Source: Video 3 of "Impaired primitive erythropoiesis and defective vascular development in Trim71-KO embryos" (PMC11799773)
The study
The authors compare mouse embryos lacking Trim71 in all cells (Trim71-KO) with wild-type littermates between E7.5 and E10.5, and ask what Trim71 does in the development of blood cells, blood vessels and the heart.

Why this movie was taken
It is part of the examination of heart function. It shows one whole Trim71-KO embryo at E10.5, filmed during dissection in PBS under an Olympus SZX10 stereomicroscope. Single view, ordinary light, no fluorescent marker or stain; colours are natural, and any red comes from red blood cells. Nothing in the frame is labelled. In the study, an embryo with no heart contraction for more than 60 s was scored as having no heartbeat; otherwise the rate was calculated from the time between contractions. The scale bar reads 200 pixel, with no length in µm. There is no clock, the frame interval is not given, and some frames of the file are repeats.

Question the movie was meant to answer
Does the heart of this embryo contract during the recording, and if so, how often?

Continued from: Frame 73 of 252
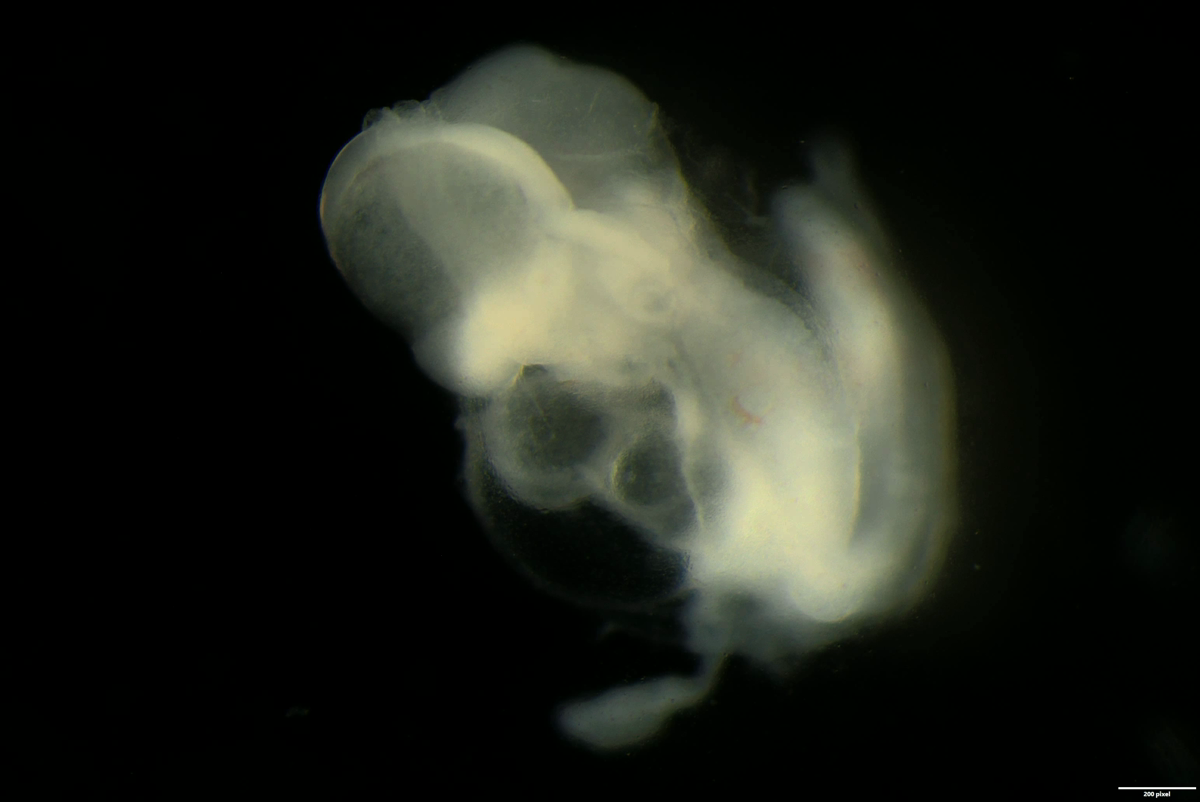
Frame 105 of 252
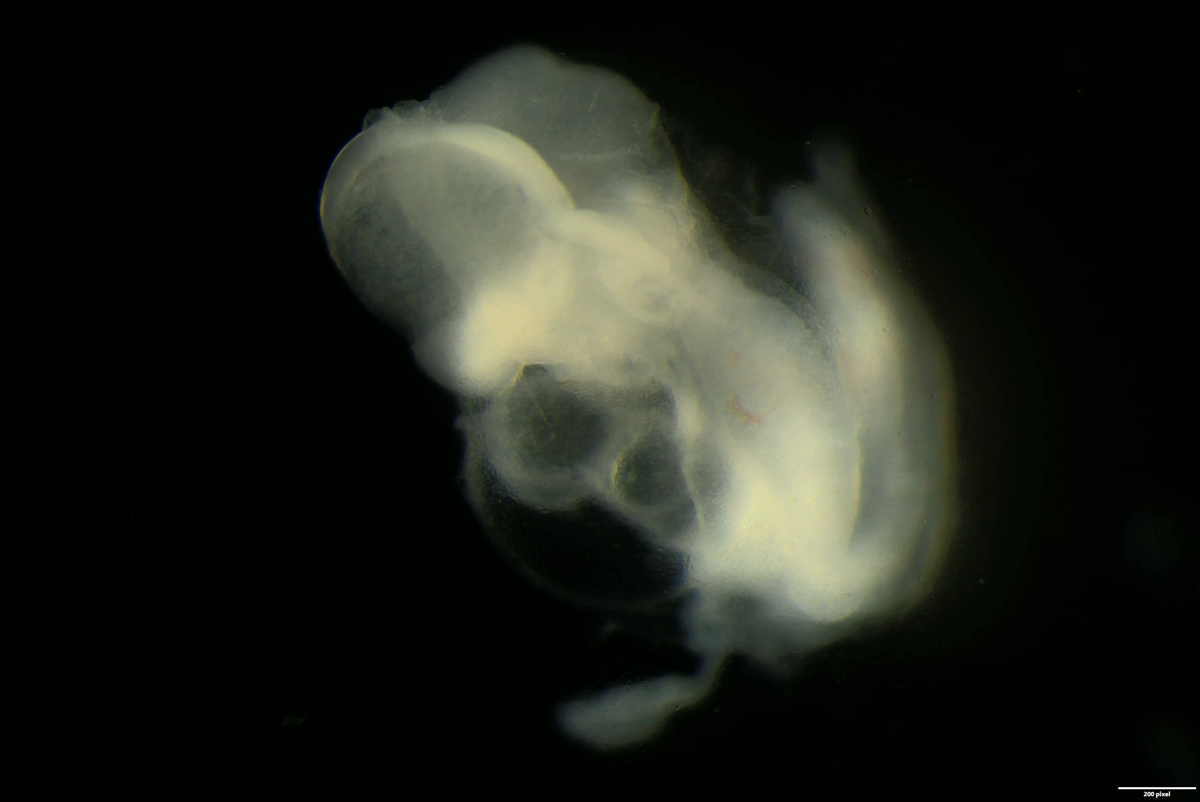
The heart remains quiescent, with no second contraction in any frame of this interval. Both chambers keep their open, rounded outlines, and the tissue band between them and the distended pericardial sac hold position. Loose particles in the PBS drift steadily over the same interval, so time is passing and the stillness is not simply a run of repeated frames.

Because the chambers stay open after their beat, the muscle is probably resting in a relaxed state rather than locked in contraction. That favours a missing trigger, from slow pacemaker firing or failed conduction, over calcium persistently holding the muscle shortened. Fluid pressure could also keep weakly contracting chambers open, and cooling remains a possible cause.

The beat began near frame 15 and the next has not followed within about 90 frames, which still gives no rate in time. The red streak stays fixed, without detectable flow.

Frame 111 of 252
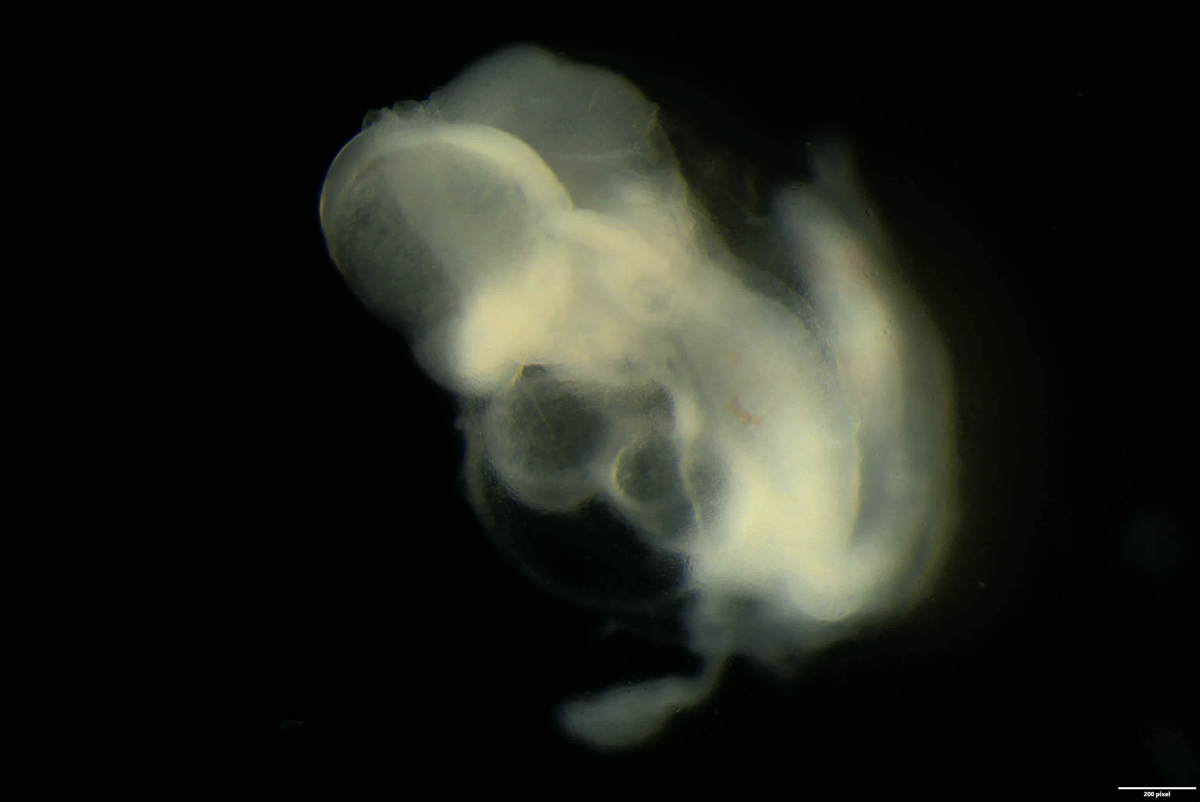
The heart rests through frame 107 and then begins a second contraction in the chamber nearer the trunk. From frame 108 its facing edge twitches toward the other chamber and returns, its trunk-side wall draws inward, and by frame 111 its cavity is narrower and paler. The farther chamber barely shortens. Its lower wall first eases slightly outward, as in the first beat, and head and trunk have hardly moved.

A new pacemaker impulse has therefore probably reached the nearer chamber after a long pause, and calcium release is shortening it before its neighbour. The outward bulge of the farther chamber suggests that fluid is being pushed into it, which is what an atrium filling a ventricle would do. A dim, rounded compartment between the nearer chamber and the trunk also darkens as the chamber narrows. This could be the other atrium or the inflow taking back some fluid, or simply tissue shifting in this view.

The two onsets lie about 93 frames apart, which favours slow, recurring activation over a single twitch, but without a frame interval it gives no rate. The red streak stays in place, with no detectable flow.

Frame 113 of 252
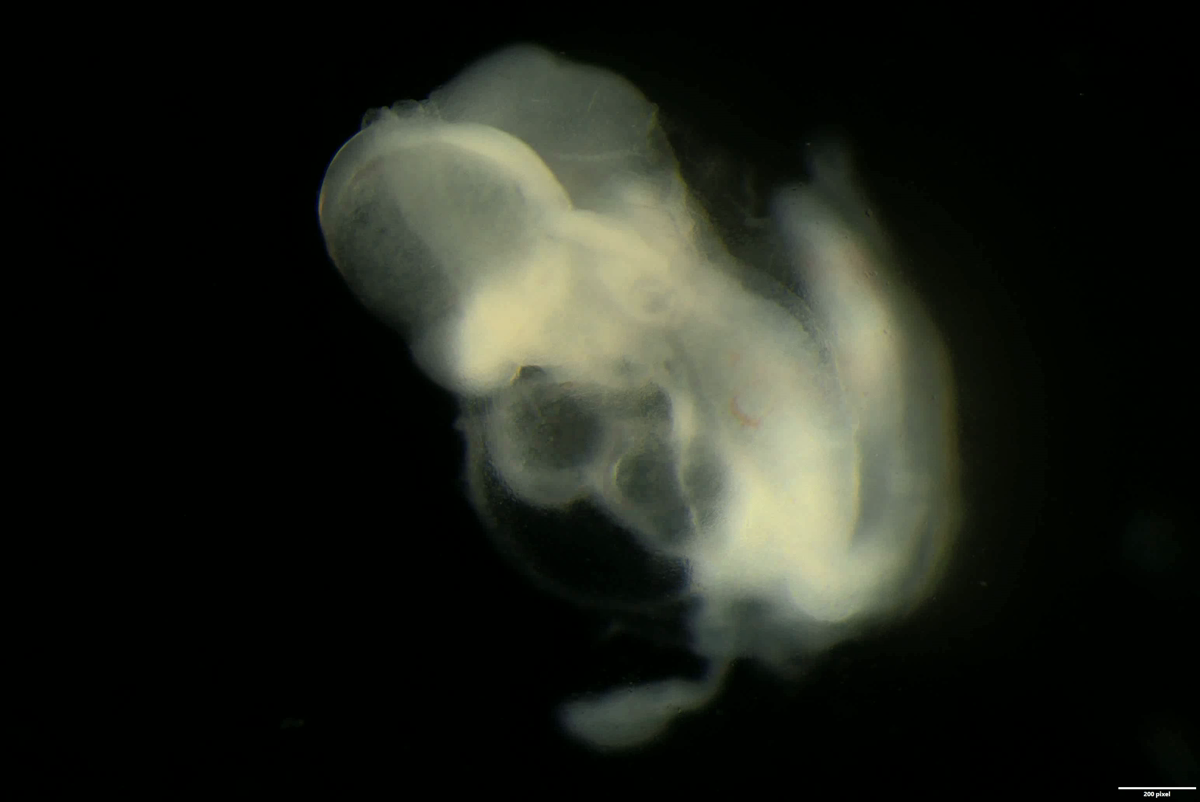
The second contraction now passes to the farther chamber. The nearer chamber narrows to its smallest at frames 112 to 113, and the pocket at its lower end darkens as if it takes some of the displaced fluid. From frame 112 the farther chamber's cavity starts to shrink, its surrounding wall looks thicker, and by frame 113 its lower margin lifts toward the head. The head and trunk begin to move apart, by less than the heart walls, so the beat again tugs on the body.

The sequence closely repeats frames 15 to 20: the nearer chamber narrows first, and the farther one begins to shorten about four frames later. Such repetition favours a pacemaker impulse conducted with a delay, probably from atrium (nearer) to ventricle (farther), over passive tugging, although fluid pushed between chambers could add to the movement.

The heart therefore contracts recurrently, with onsets about 93 frames apart, but an unknown frame interval prevents a rate. The red streak shifts only with the trunk tissue, so neither contraction has visibly driven those red cells along their vessel.

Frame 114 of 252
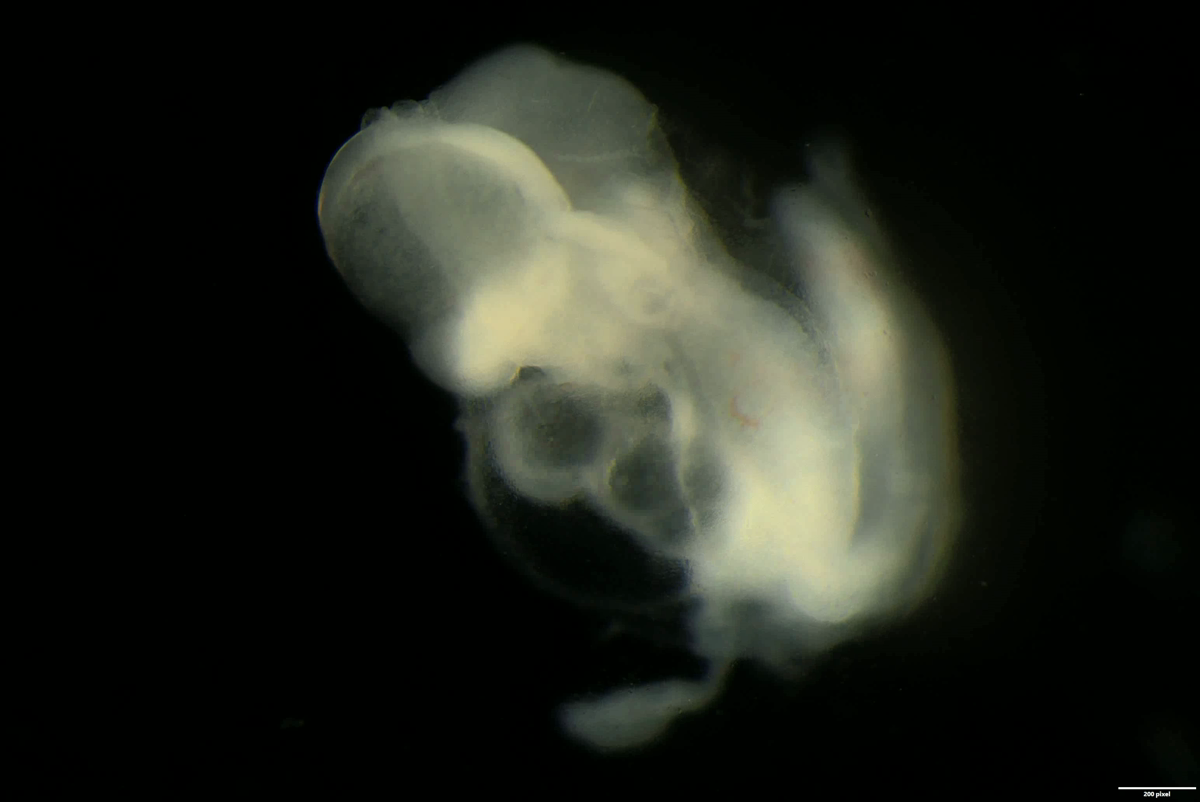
The second beat continues with the chambers out of phase: the farther chamber is still contracting while the nearer one refills. In this single frame the farther chamber's lower wall lifts clearly toward the head and its cavity looks rounder, with a thick rim. The nearer chamber's facing edge sweeps back toward its neighbour and its upper end broadens, by much more than the head and trunk shift.

This matches frame 21, where the first beat reached the same stage, so two beats now show a similar order. That supports atrium-then-ventricle conduction, with calcium probably already falling in the nearer chamber's cardiomyocytes as it rises in the farther one's. The farther chamber's pull could also stretch the nearer one open, so its widening need not be relaxation alone.

The red streak stays in its tissue, so this contraction still gives no visible sign of blood flow. The farther chamber's relaxation has yet to be seen.

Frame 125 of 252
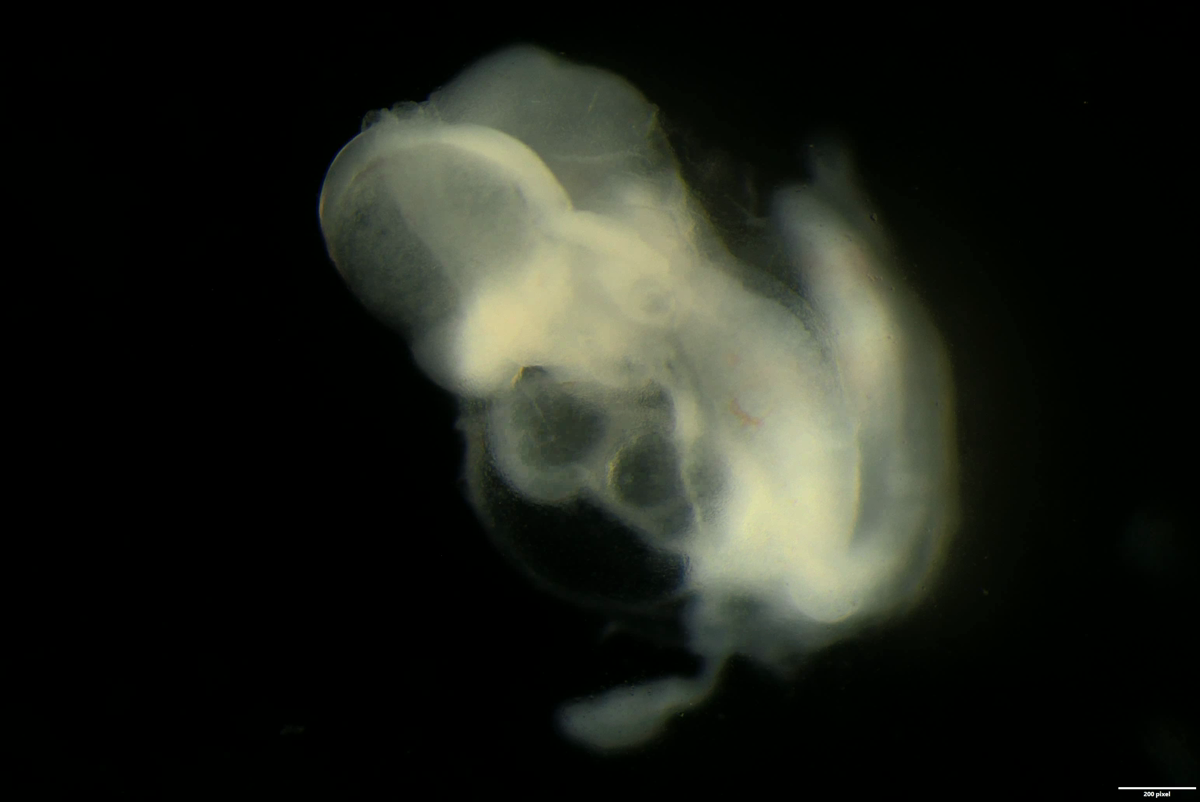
The heart completes the strongest phase of its second beat and starts to relax. The farther chamber keeps shortening until about frames 118 to 120, with its lower wall lifting much closer to the head while the nearer chamber's facing edge bulges toward it. From frame 121 the movement reverses: the farther cavity broadens, its lower wall settles back and the nearer chamber's edge eases toward the trunk. By frame 125 the wall has recovered more than half of its movement. Head and trunk, pushed apart during shortening, swing back together over the same frames, so the beat itself moves the body.

This supplies the relaxation missing at frame 114 and again resembles the first beat, with about nine frames from the start of shortening in the farther chamber to its reversal. That chamber's cardiomyocytes are probably clearing calcium as fluid re-enters, although elastic recoil could contribute. Two similar cycles strengthen the case for infrequent but coordinated excitation, probably from atrium to ventricle.

The red streak moves only with the trunk tissue, so even a complete contraction leaves those red cells without detectable flow.

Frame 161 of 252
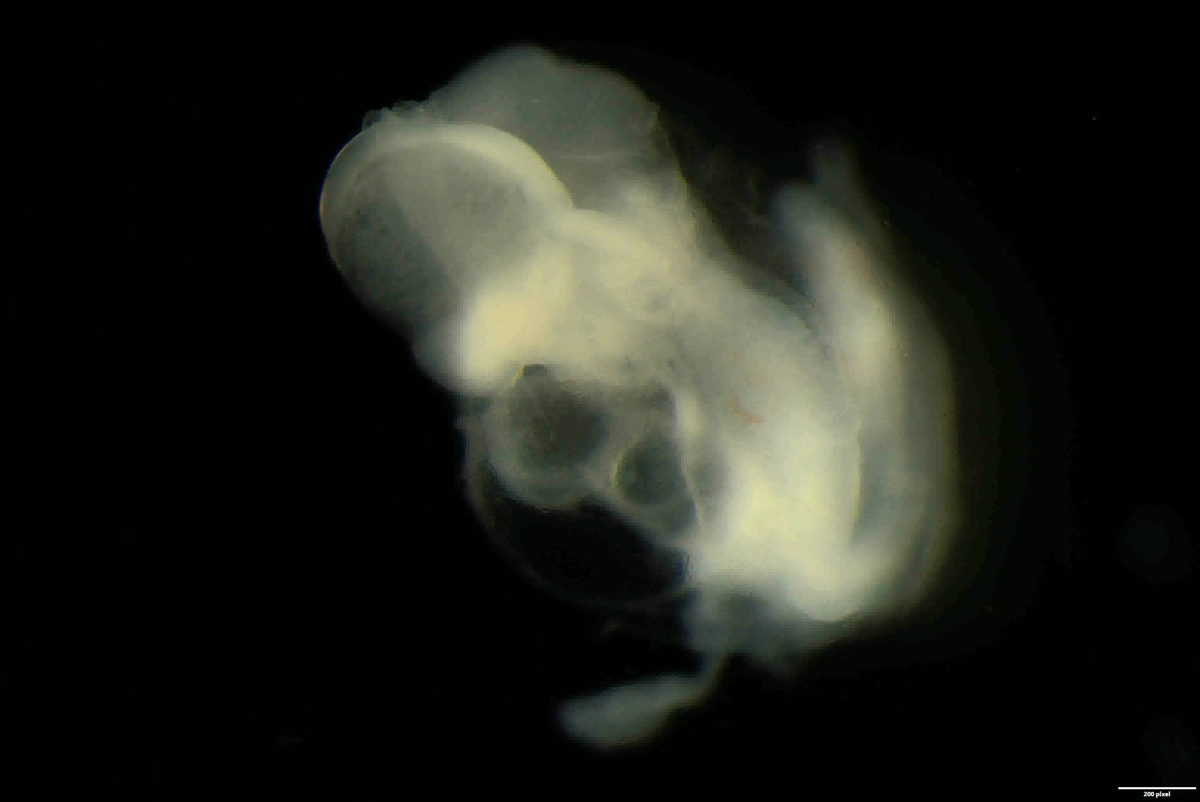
The heart finishes relaxing after its second beat and returns to rest, with no third contraction. The farther chamber's lower wall settles further from the head, and the nearer chamber's facing edge eases a little toward the trunk. Most of this is done by about frame 141, the rest by about frame 160, and then both chambers stay open and rounded. The last small differences at frame 161 coincide with softer image detail across the embryo, so they are not evidence of a new beat.

The cardiomyocytes have probably cleared the calcium from the last contraction and are waiting for another pacemaker impulse. Particles in the PBS have drifted, so time is passing during this stillness. Only 53 frames have elapsed since the onset at frame 108, so this pause fits the earlier 93-frame interval without yet testing its regularity. A similar interval would put the next onset near frame 201. The red streak stays fixed, without detectable flow.

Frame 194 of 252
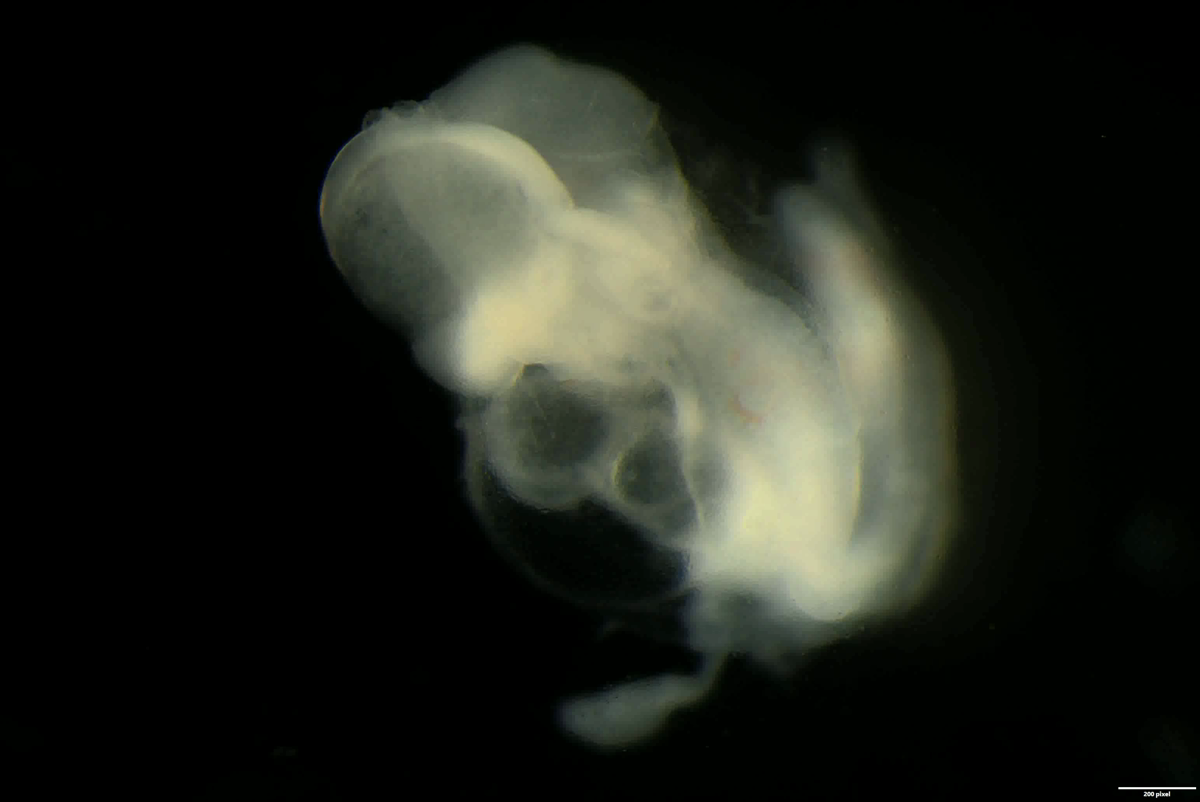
The heart stays at rest, with no third contraction in any frame of the interval. Both chambers remain open and rounded, the tissue band between them keeps its width, and the farther chamber's lower wall stays where it settled after the second beat. The two earlier beats each took ten frames or more to shorten and recover, and nothing like them appears here. The largest differences are in head texture as image detail sharpens, not in heart muscle.

The cardiomyocytes are therefore probably still relaxed and waiting for a pacemaker impulse. This pause has now reached 86 frames from the onset at frame 108, still short of the earlier 93-frame interval, so it fits slow, recurring firing without yet showing that the rhythm is regular. The next few frames, around frame 201, are the real test. The red streak stays fixed, without detectable flow.

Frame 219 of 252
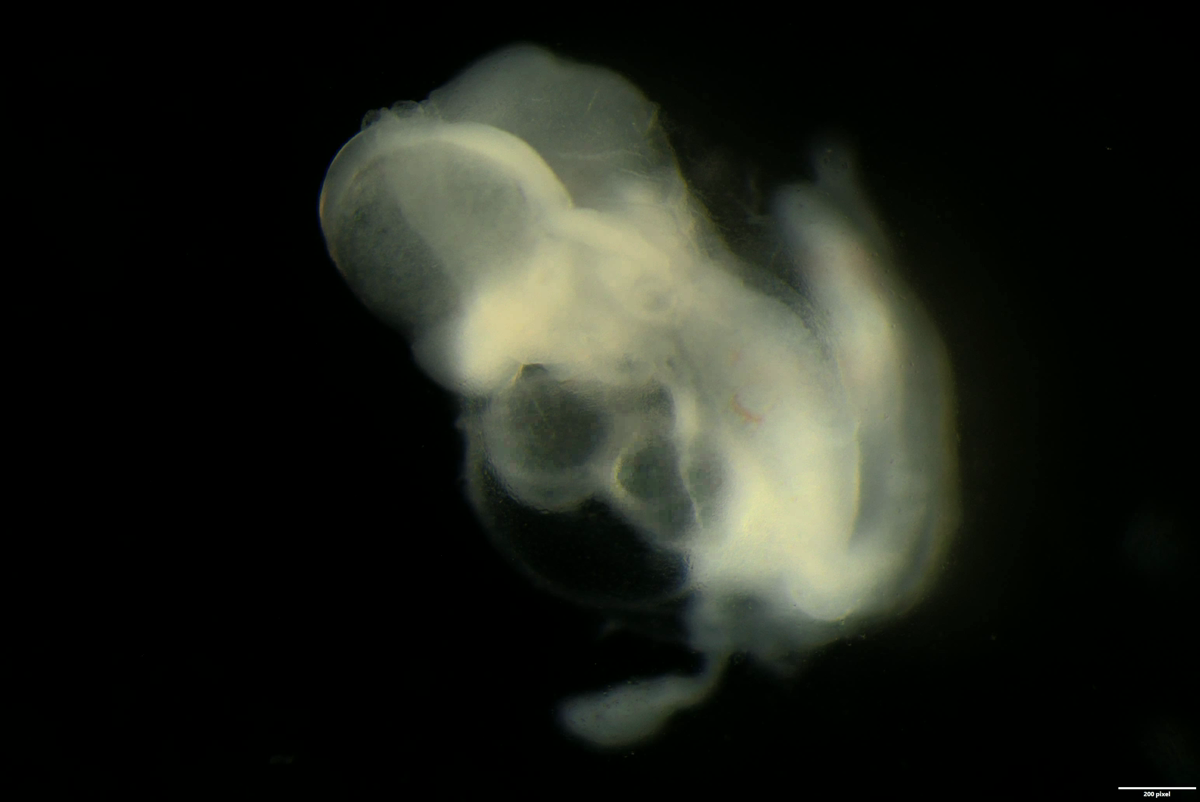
The heart rests through frame 215, then begins a third contraction in the chamber nearer the trunk. The impulse expected near frame 201 produces no visible beat. From frame 216 that chamber's facing edge twitches toward the other chamber and then moves back toward the trunk, while its trunk-side wall draws in, so by frame 219 its rounded cavity is narrower and paler. The pocket at its lower end darkens, probably with displaced fluid. The farther chamber has not shortened, and its lower wall eases slightly outward, as at the start of both earlier beats.

The nearer chamber is therefore probably again the first to be excited, and is pushing fluid into its neighbour before that chamber contracts. Shortening and recovery there are still needed to complete the beat.

The onset falls about 108 frames after the last, against about 93 before. The pacemaker may be firing slowly and slightly irregularly, or slowing as the embryo cools. Particles in the PBS drift at an even pace through this pause, so a long run of repeated frames is unlikely to explain the difference. The red streak stays fixed, without detectable flow.

